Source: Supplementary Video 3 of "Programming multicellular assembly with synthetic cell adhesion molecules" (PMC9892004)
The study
The authors build synthetic cell adhesion molecules (synCAMs) by joining a chosen extracellular binding domain to the transmembrane and intracellular domains of a native adhesion molecule, express them in cells, and film how the cells contact each other and arrange themselves.

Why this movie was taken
It tests a synCAM aimed at a native adhesion molecule, P-cadherin (PCAD). All cells are L929 mouse fibroblasts, which have low adhesion of their own. Orange cells express wild-type PCAD and cytosolic mCherry; blue cells express cytosolic BFP. The colours mark cell type, not the adhesion molecules. Left panel (A): the blue cells lack a synCAM. Right panel (B): the blue cells express an anti-PCAD synCAM (anti-PCAD scFv with ICAM-1 transmembrane and intracellular domains). The two types were mixed 1:1, about 80 cells in all, in a non-adherent round-bottom well. Maximum projections from confocal imaging; the label says each frame is 1 h. The paper describes a 24 h assay. No clock or scale bar is visible in the frames seen.

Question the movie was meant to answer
How do the blue and orange cells arrange themselves relative to each other over time, with and without the synCAM?

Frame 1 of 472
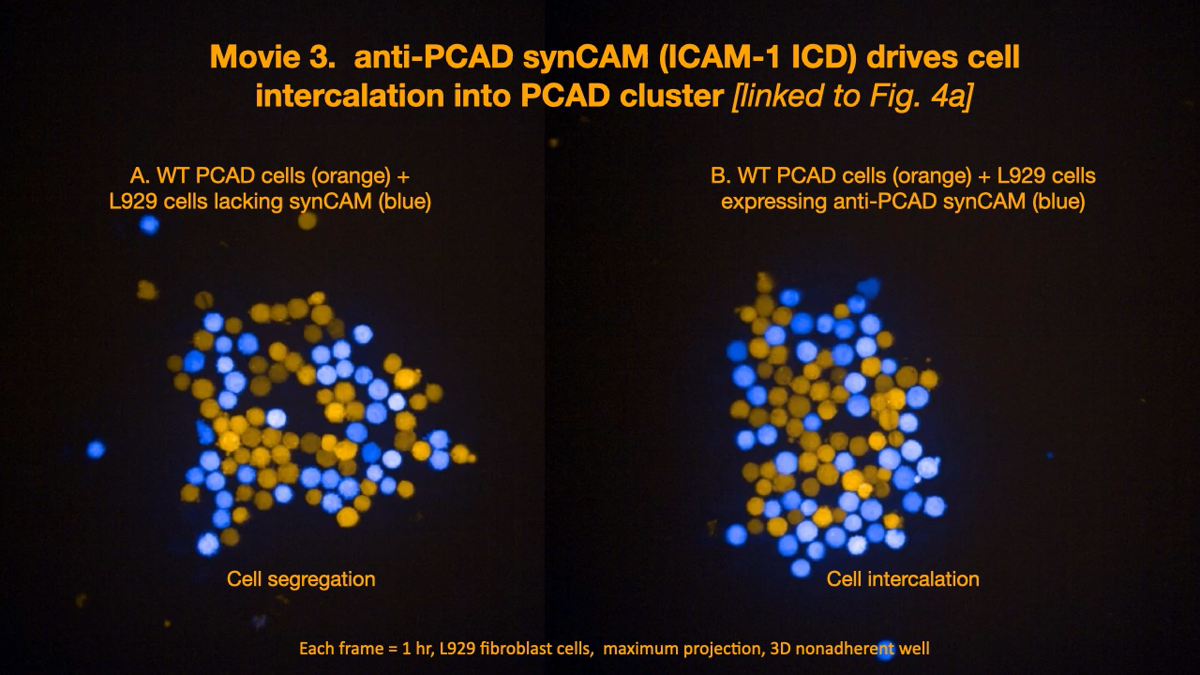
Two populations of weakly adhesive L929 fibroblasts have just been brought together, and adhesion has not yet sorted them. The mCherry cells carry P-cadherin, which is known to bind P-cadherin on neighbouring cells in a calcium-dependent way and to couple through catenins to actin, so that contacts widen and a cell group compacts. The BFP cells have no such partner in the control well. In the other well, their synCAM's scFv should grip P-cadherin directly, while its ICAM-1 tail probably links that bond to the cortex through ERM-type adaptors. The experiment therefore asks whether a heterotypic bond can compete with cadherin's homotypic one and draw BFP cells in among the P-cadherin cells, rather than leaving them excluded.

In both wells the cells are still round, the shape of suspended cells whose cortical tension is hardly opposed by adhesion. They lie in loose, gappy sheets, with mostly point-like contacts and a few strays. Both types are interspersed, with same-type patches that could reflect chance settling or the first cadherin contacts; one frame cannot separate these. The wells thus start out similar, with no clear synCAM effect yet. mCherry brightness varies between cells, but it is cytosolic and does not report P-cadherin level.

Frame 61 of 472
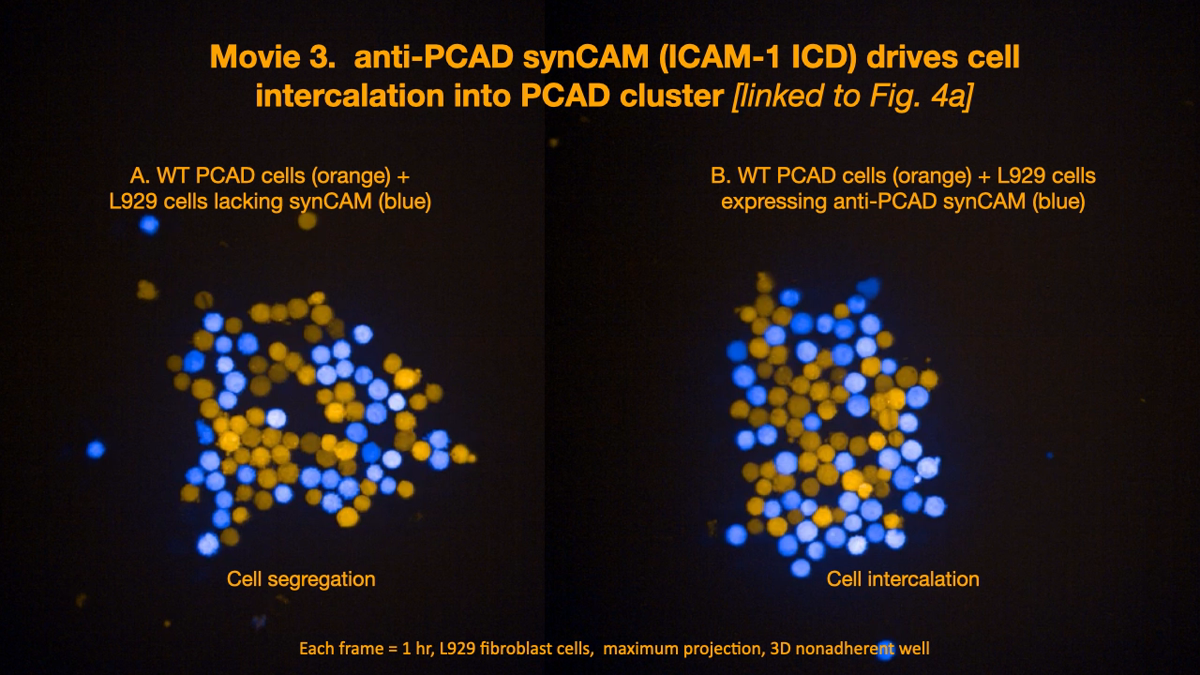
Neither population visibly changed over this interval: every cell in both wells, including the unattached strays, keeps the same place, outline and brightness. Living, loosely held fibroblasts would be expected to jostle, bleb or shift slightly within an hour, so the movie is almost certainly holding its first time point. Video frames therefore cannot be counted as hours here, since 60 h would also exceed the 24 h assay.

This stillness says nothing about adhesion strength. It does not show that P-cadherin contacts have locked the cells in place, or that the synCAM is slow to engage. The starting state still stands, with round cells, gaps in both sheets and the two types interspersed with or without the synCAM. Sorting, compaction and intercalation have yet to be seen.

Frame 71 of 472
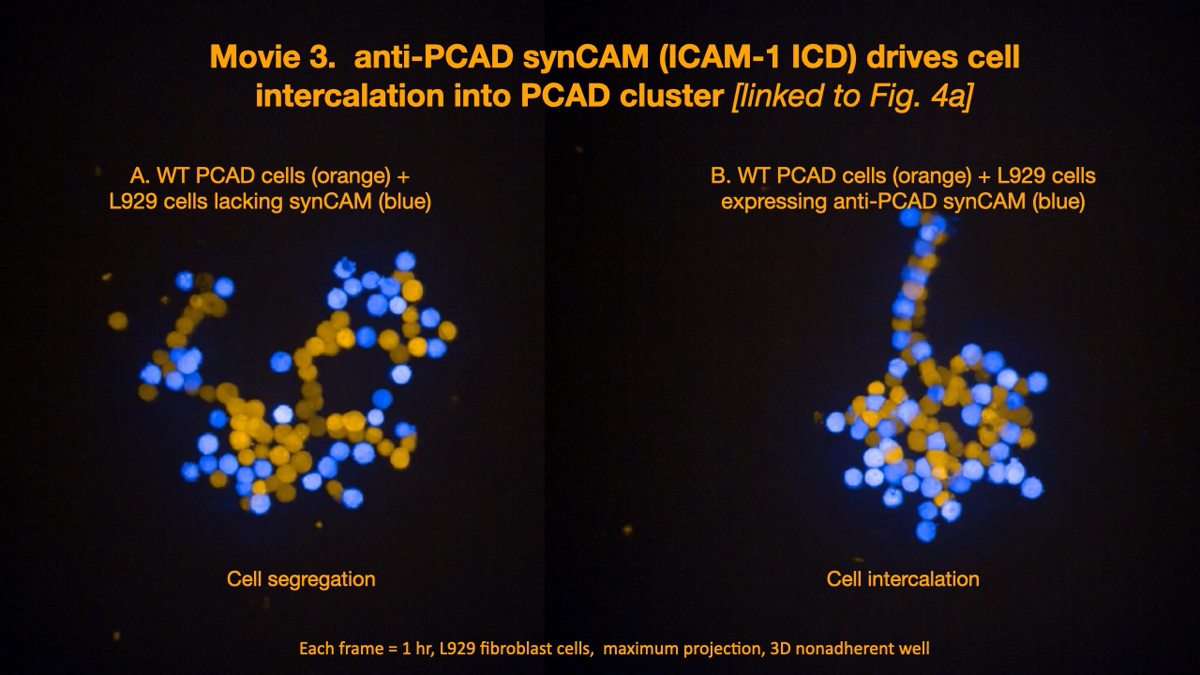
P-cadherin cells have begun pulling together in both wells, the first real change and probably one 1 h time step. In the control, mCherry cells now touch in continuous strands and a denser patch, with wide gaps opening between them, as expected if cadherin contacts gather cells faster than the whole group can round up. BFP cells without synCAM mostly hang in groups along the outside of these strands. They have not been shed, perhaps held by weak residual adhesion or by settling in the round-bottomed well.

With the synCAM, the main body is tighter, cells overlap in depth, and cells are changing neighbours toward a finer mix. About 60% of neighbouring pairs now join a BFP cell to a P-cadherin cell, up from about 45% at the start and above the 50% that chance placement would give; the control stays below or near 50%. Both types also share a narrow arm, although a flap of sheet turned edge-on could look similar. This is early evidence that scFv–P-cadherin bonds make BFP cells intercalate and do not only hold them where they settled. Many synCAM cells still protrude singly from the rim, and most cells remain round, so contacts have barely widened.

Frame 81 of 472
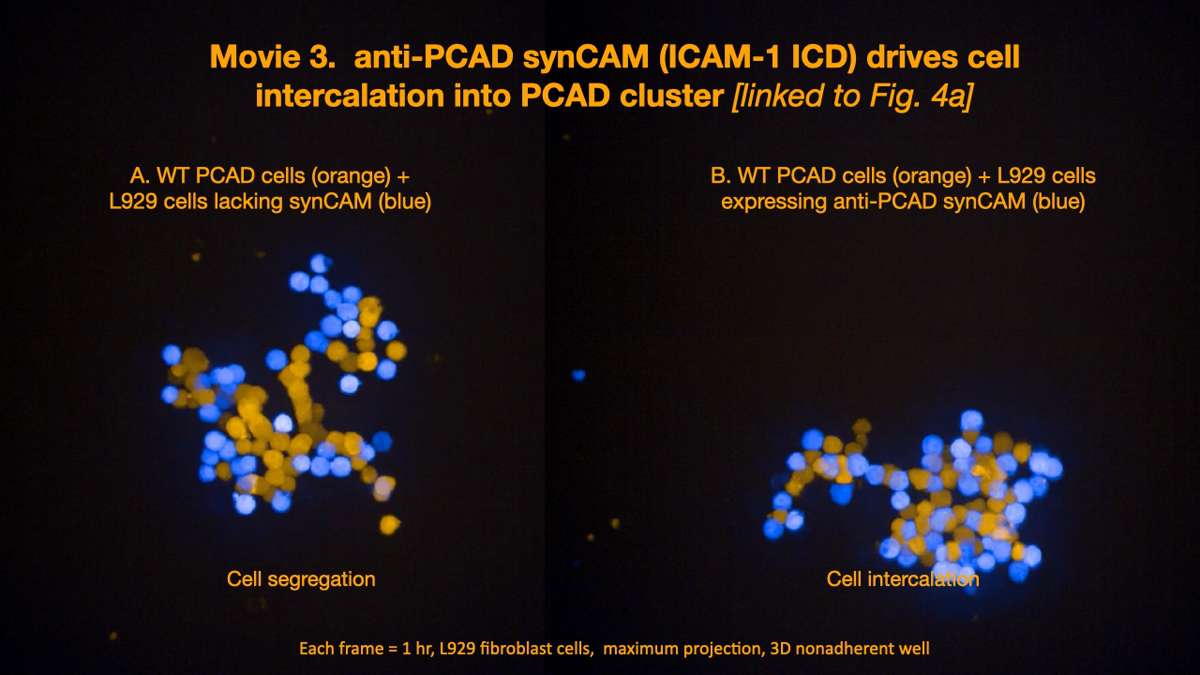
P-cadherin adhesion is now contracting the control group: within one step, probably 1 h, its projected area falls by about a seventh, and the mCherry strands on one side thicken into a mass whose cell borders are harder to tell apart. That fits cadherin contacts widening as cortical actin is remodelled beneath them, although stacked cells in a projection would blur borders too. On the other side, the BFP cells that closed a loop between the main mass and an outlying mixed group have parted, so that group now hangs on by BFP cells near the tip of the mCherry cord. A break at BFP–BFP contacts is expected of weak residual adhesion. BFP cells without synCAM are otherwise carried along at the edge.

With the synCAM, the whole aggregate has shifted and its arm has swung round and gathered into a clump, still tethered by a narrow bridge of both cell types. Staying attached through that movement supports real scFv–P-cadherin bonds, while the clump's greater width keeps the folded-sheet explanation open. Unlike pairs rise again, to about two thirds of neighbours, so BFP cells are still intercalating among P-cadherin cells, and some interior cells look flattened against neighbours of the other type. Aggregate drift or rolling probably contributes to the displacement, so it should not be read as cell migration.

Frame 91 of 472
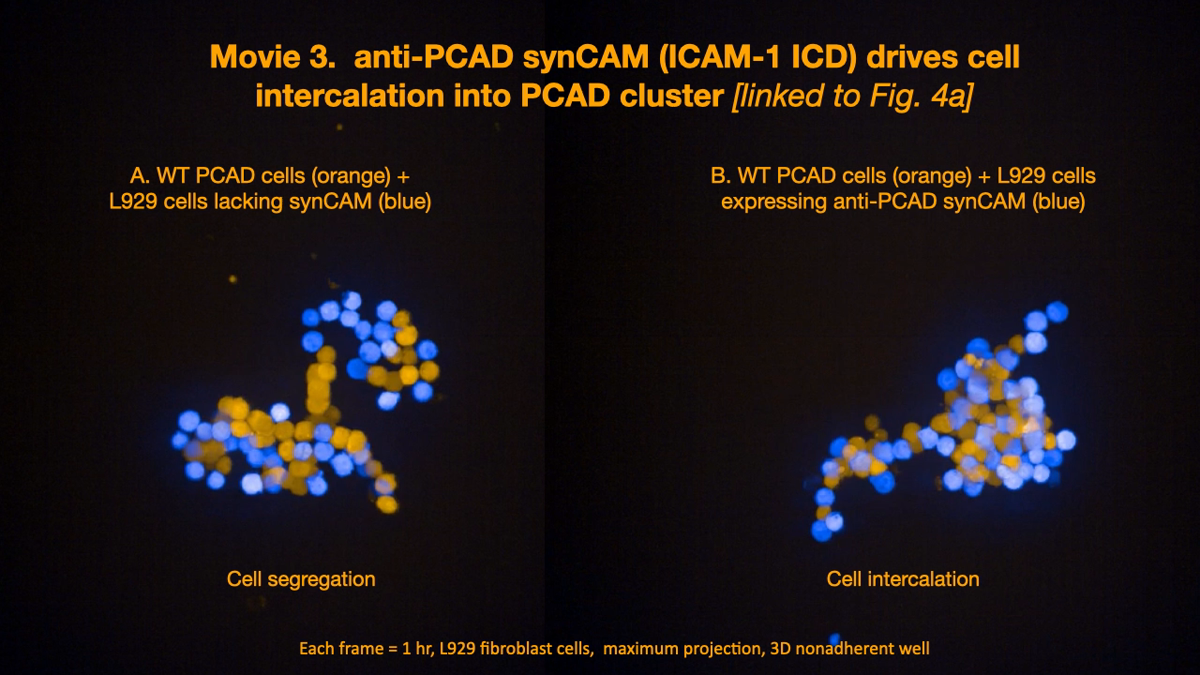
The synCAM aggregate is compacting as a mixed tissue: its main body covers about a fifth less area than an hour-step ago and its gaps have closed, with BFP cells still set among P-cadherin cells. Contact-driven rounding probably explains this, although tilting or folding would also shrink the projected area. The side arm keeps much the same hooked arrangement, and its bridge now runs as a nearly single-file chain of both types. Those mixed links are evidently durable, as expected if scFv grips P-cadherin. A second short arm ends in BFP cells touching one another, which the scFv should not support, so weak residual adhesion probably contributes.

In the control, P-cadherin cells form a denser band from which an mCherry cord stands up. The outlying group is curling into a ring and connects to the tip of that cord only through a loose line of BFP cells, with small gaps in it. Cadherin bonds hold the cord itself, whereas this last link rests on cells that have no designed adhesion. BFP cells line much of the rim, but some overlap the band, so segregation remains incomplete.

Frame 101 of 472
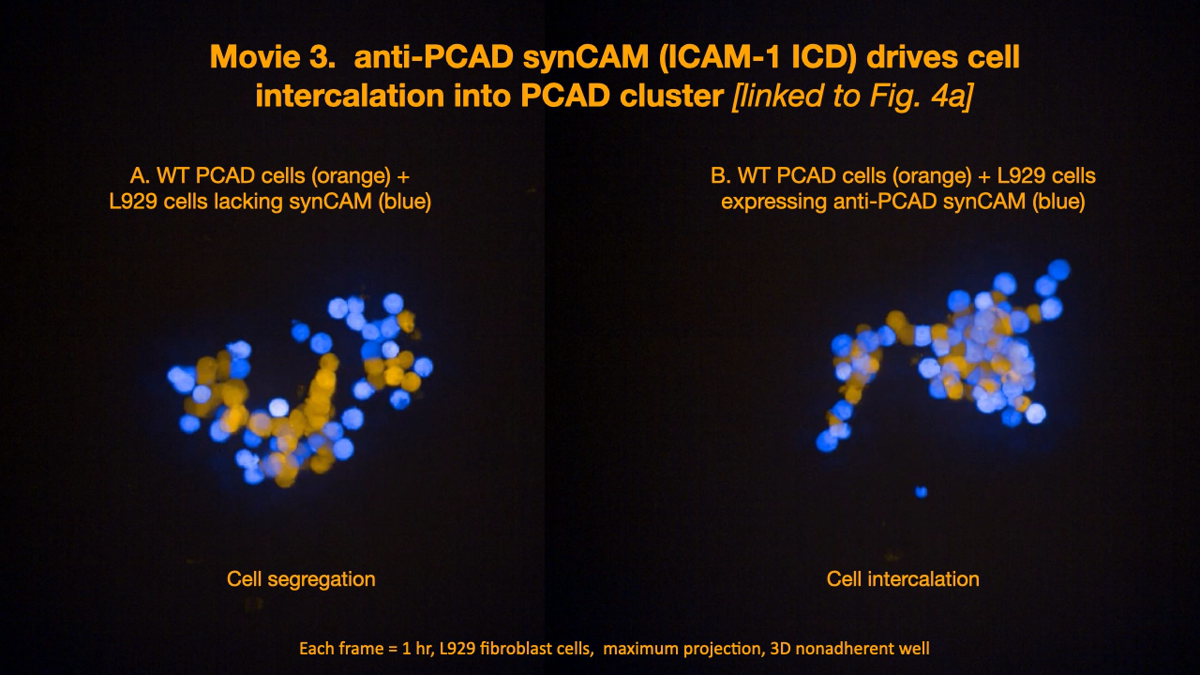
P-cadherin adhesion is now bending the control group into a crescent. The upright mCherry strand has merged with the middle of the band into a thick cord with blurred cell borders, consistent with widening cadherin contacts. BFP cells are mostly strung along its flanks, though some still overlap mCherry cells. The BFP stretch that linked the cord's tip to the outlying ring has opened into a clear gap, as expected of weak residual adhesion, and the outlying group is now a separate piece in projection. It lies close to the cord, near a few BFP cells, so folding or rolling could also contribute.

With the synCAM, the main body is smaller and rounder, and its mixed bridge has shortened while still holding the hooked arm as the aggregate shifts. These heterotypic contacts therefore probably carry load as the tissue draws in. BFP cells now overlie much of the body, but a projection cannot show whether they are inside it or merely coating it. The BFP-tipped short arm also persists.

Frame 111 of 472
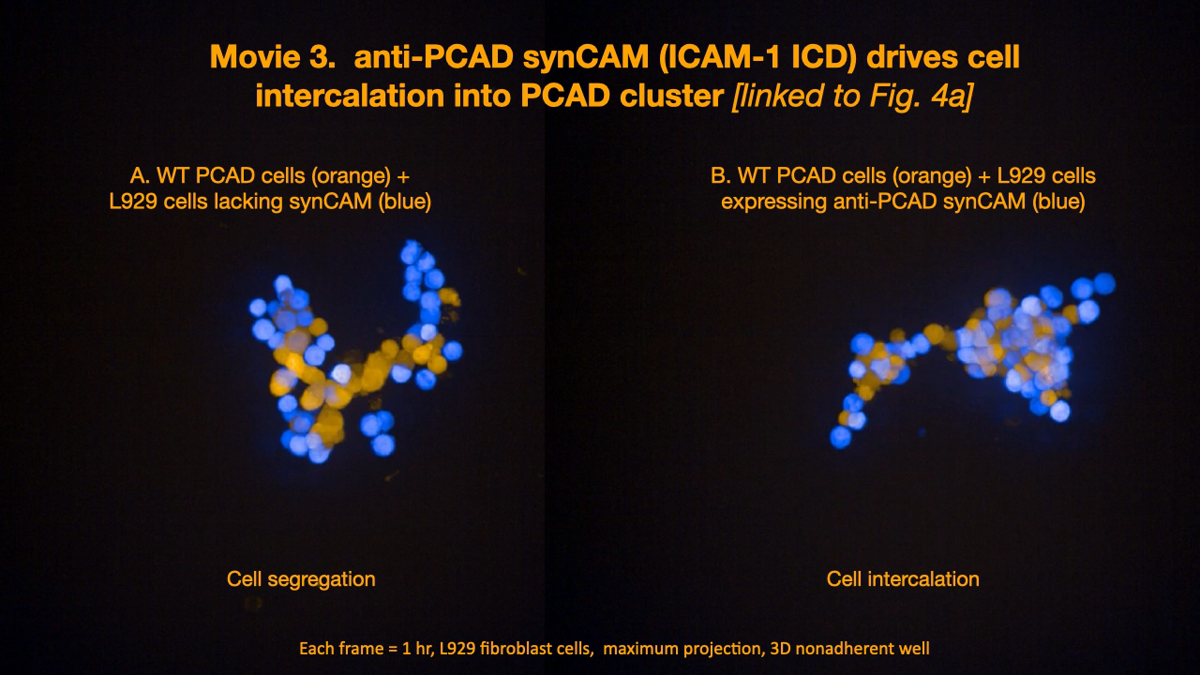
P-cadherin cells in the control have now joined two pieces: the free end of the mCherry cord has swung over to the outlying group, and mCherry cells run almost unbroken from one arm of the aggregate to the other. Chance contact during tilting or drift probably brought them together, with homotypic cadherin bonds then holding the join. BFP cells are being left outside it. The outlying group's ring has opened into a projecting column of mostly BFP cells, and a BFP trio, probably from the cord's flank, now sits apart. These cells still touch one another, so residual adhesion remains, and some BFP cells still overlap mCherry cells in the other arm.

The synCAM aggregate keeps its mixed body, side arm and BFP-tipped short arm despite shifting. Its bridge has lengthened again without breaking, so last step's shortening was not steady drawing-in, but the mixed contacts do look durable. The body has barely compacted further.

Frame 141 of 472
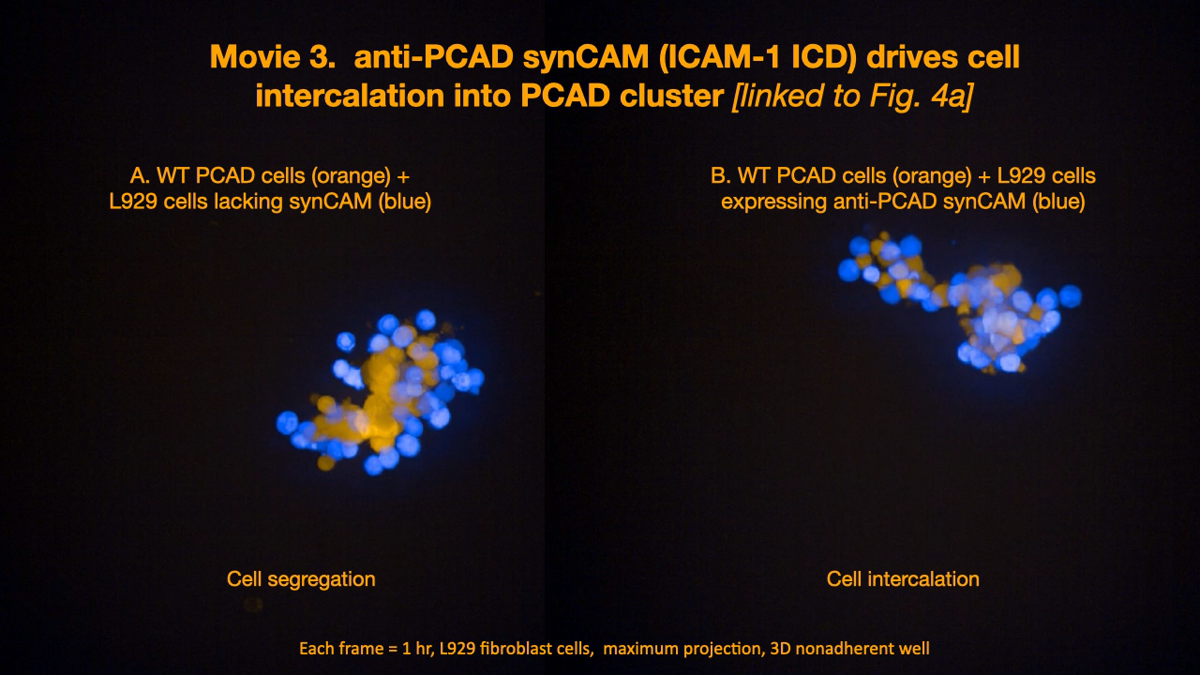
The control's P-cadherin cells are consolidating into one core while BFP cells are displaced to its outside. Over about three 1 h steps the open arms fold in, the BFP column and separate trio disappear as distinct pieces, and the mCherry cord thickens into a bent mass whose cells are hard to tell apart. Widening cadherin contacts probably drive this, with rolling bringing the arms together. BFP cells without synCAM stay round and fringe the core, some barely attached, as expected if they cannot share those bonds. Many still overlap mCherry cells on one flank, so sorting is incomplete.

The synCAM aggregate keeps its mixed side arm, still on the side opposite the BFP-tipped short arm. It pivots about its bridge and projects about a fifth shorter, while the bridge stays little more than one cell wide. That supports durable scFv–P-cadherin contacts, since so few of them hold the arm. The body turns narrower in the first of these steps, and at the same time an mCherry-rich patch appears at its edge. Rotation probably exposed that patch, although homotypic cadherin bonds competing with the heterotypic ones could also gather mCherry cells there.

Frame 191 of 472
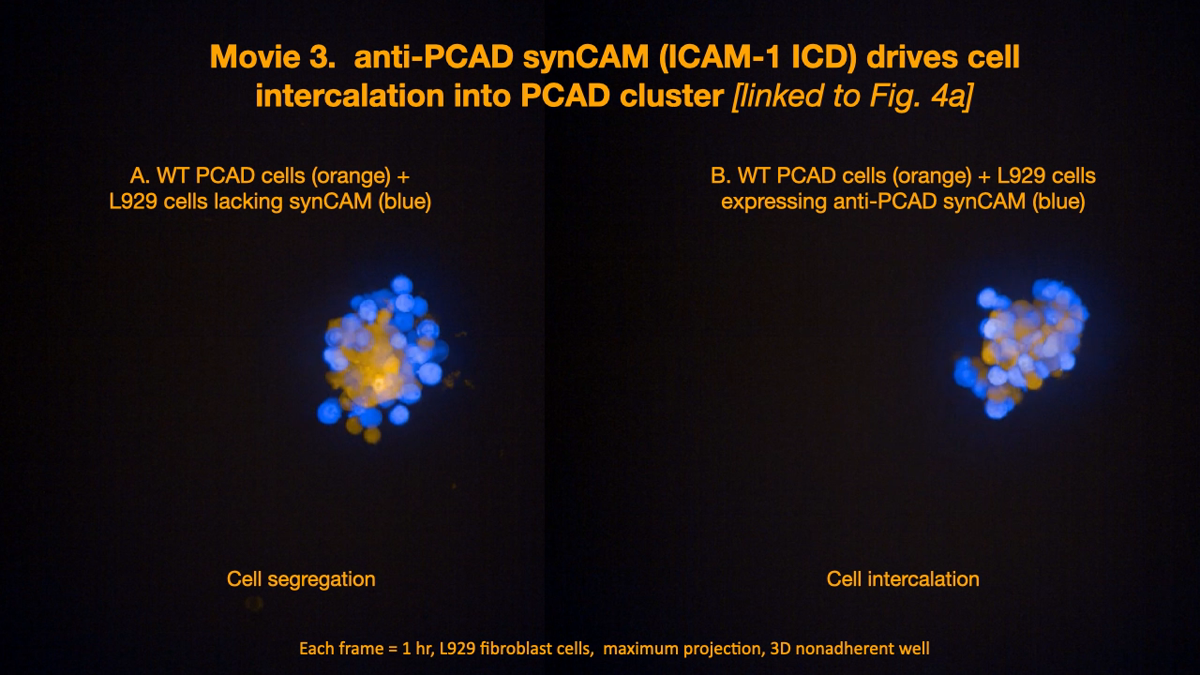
The synCAM aggregate still holds its mixed arm by a single-file bridge while the whole group turns. Over about five 1 h steps the arm swings round and stays extended, then projects much shorter in the last two steps, until only a stubby mixed lobe is visible. Cells toward its tip look dim and blurred as it shortens, so the arm is probably tilting along the line of sight and need not have been reeled in. Before that, a BFP cell and an mCherry cell in the bridge share a broad, flat contact that never breaks, which supports an scFv–P-cadherin bond that bears load and can widen. The mCherry-rich patch is no longer distinct, so it need not mark sorting; rotation may have hidden it. mCherry cells show between BFP cells across the body, consistent with intercalation.

In the control, homotypic cadherin bonds have gathered the bent mass into a compact central core, with most of the rounding in the first step. BFP cells, still spherical, surround it like loosely attached beads. A few mCherry cells remain at the rim, and BFP cells overlap one flank, so segregation is clearer but imperfect.

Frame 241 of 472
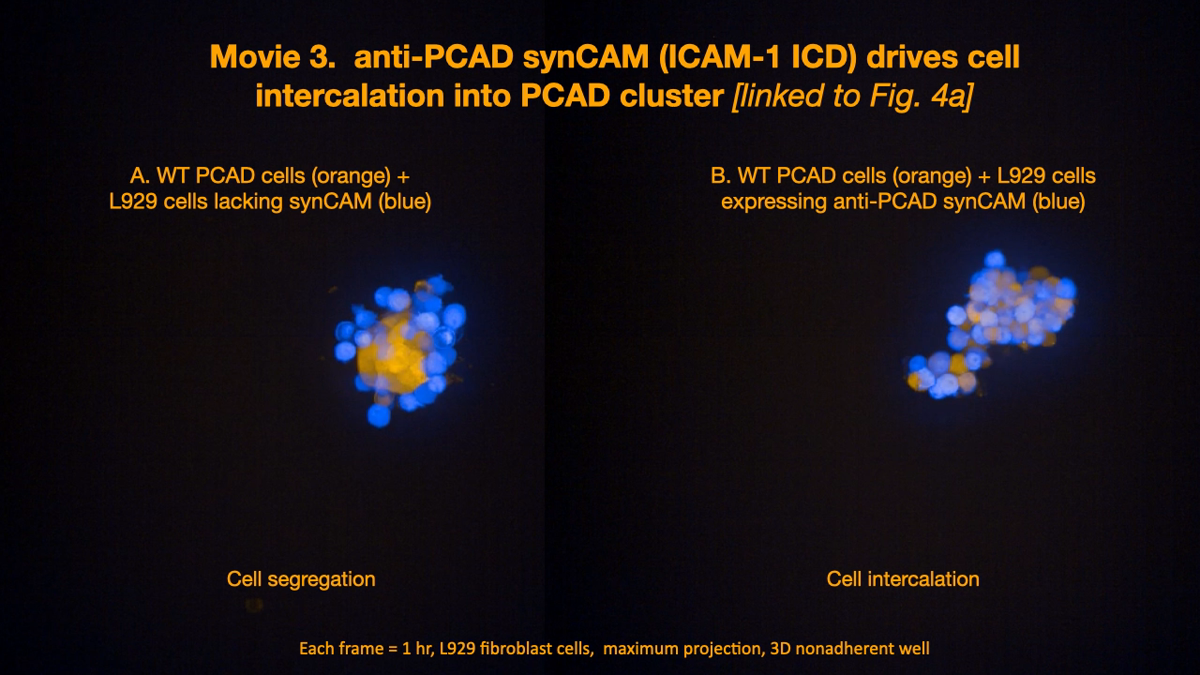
The synCAM aggregate keeps a jointed mixed lobe. Over about five 1 h steps the aggregate turns, and by mid-interval the lobe projects clearly again at more than two cell widths beyond its earlier reach, joined by a narrow neck of BFP and mCherry cells that stretches, then bends without parting. The scFv–P-cadherin bonds, with some help from cadherin pairs, thus seem strong enough to hold the pieces together, but contacts have not widened enough to round them into one sphere. Both types remain interspersed in the body and lobe from every angle the rotation offers, which argues against a BFP shell over an mCherry core.

In the control, P-cadherin cells now form a smoother, nearly continuous core with blurred borders, as expected of widening homotypic contacts. The core becomes enclosed: mCherry falls from about a fifth of the group's rim to under a tenth, mostly in the third step, and the mCherry pair formerly at the rim no longer protrudes, having been absorbed, lost or turned from view. One outlying mCherry cell looks hollow and may be dying. Some BFP cells still overlie the core, and round BFP cells still cling outside, so exclusion has not meant detachment.

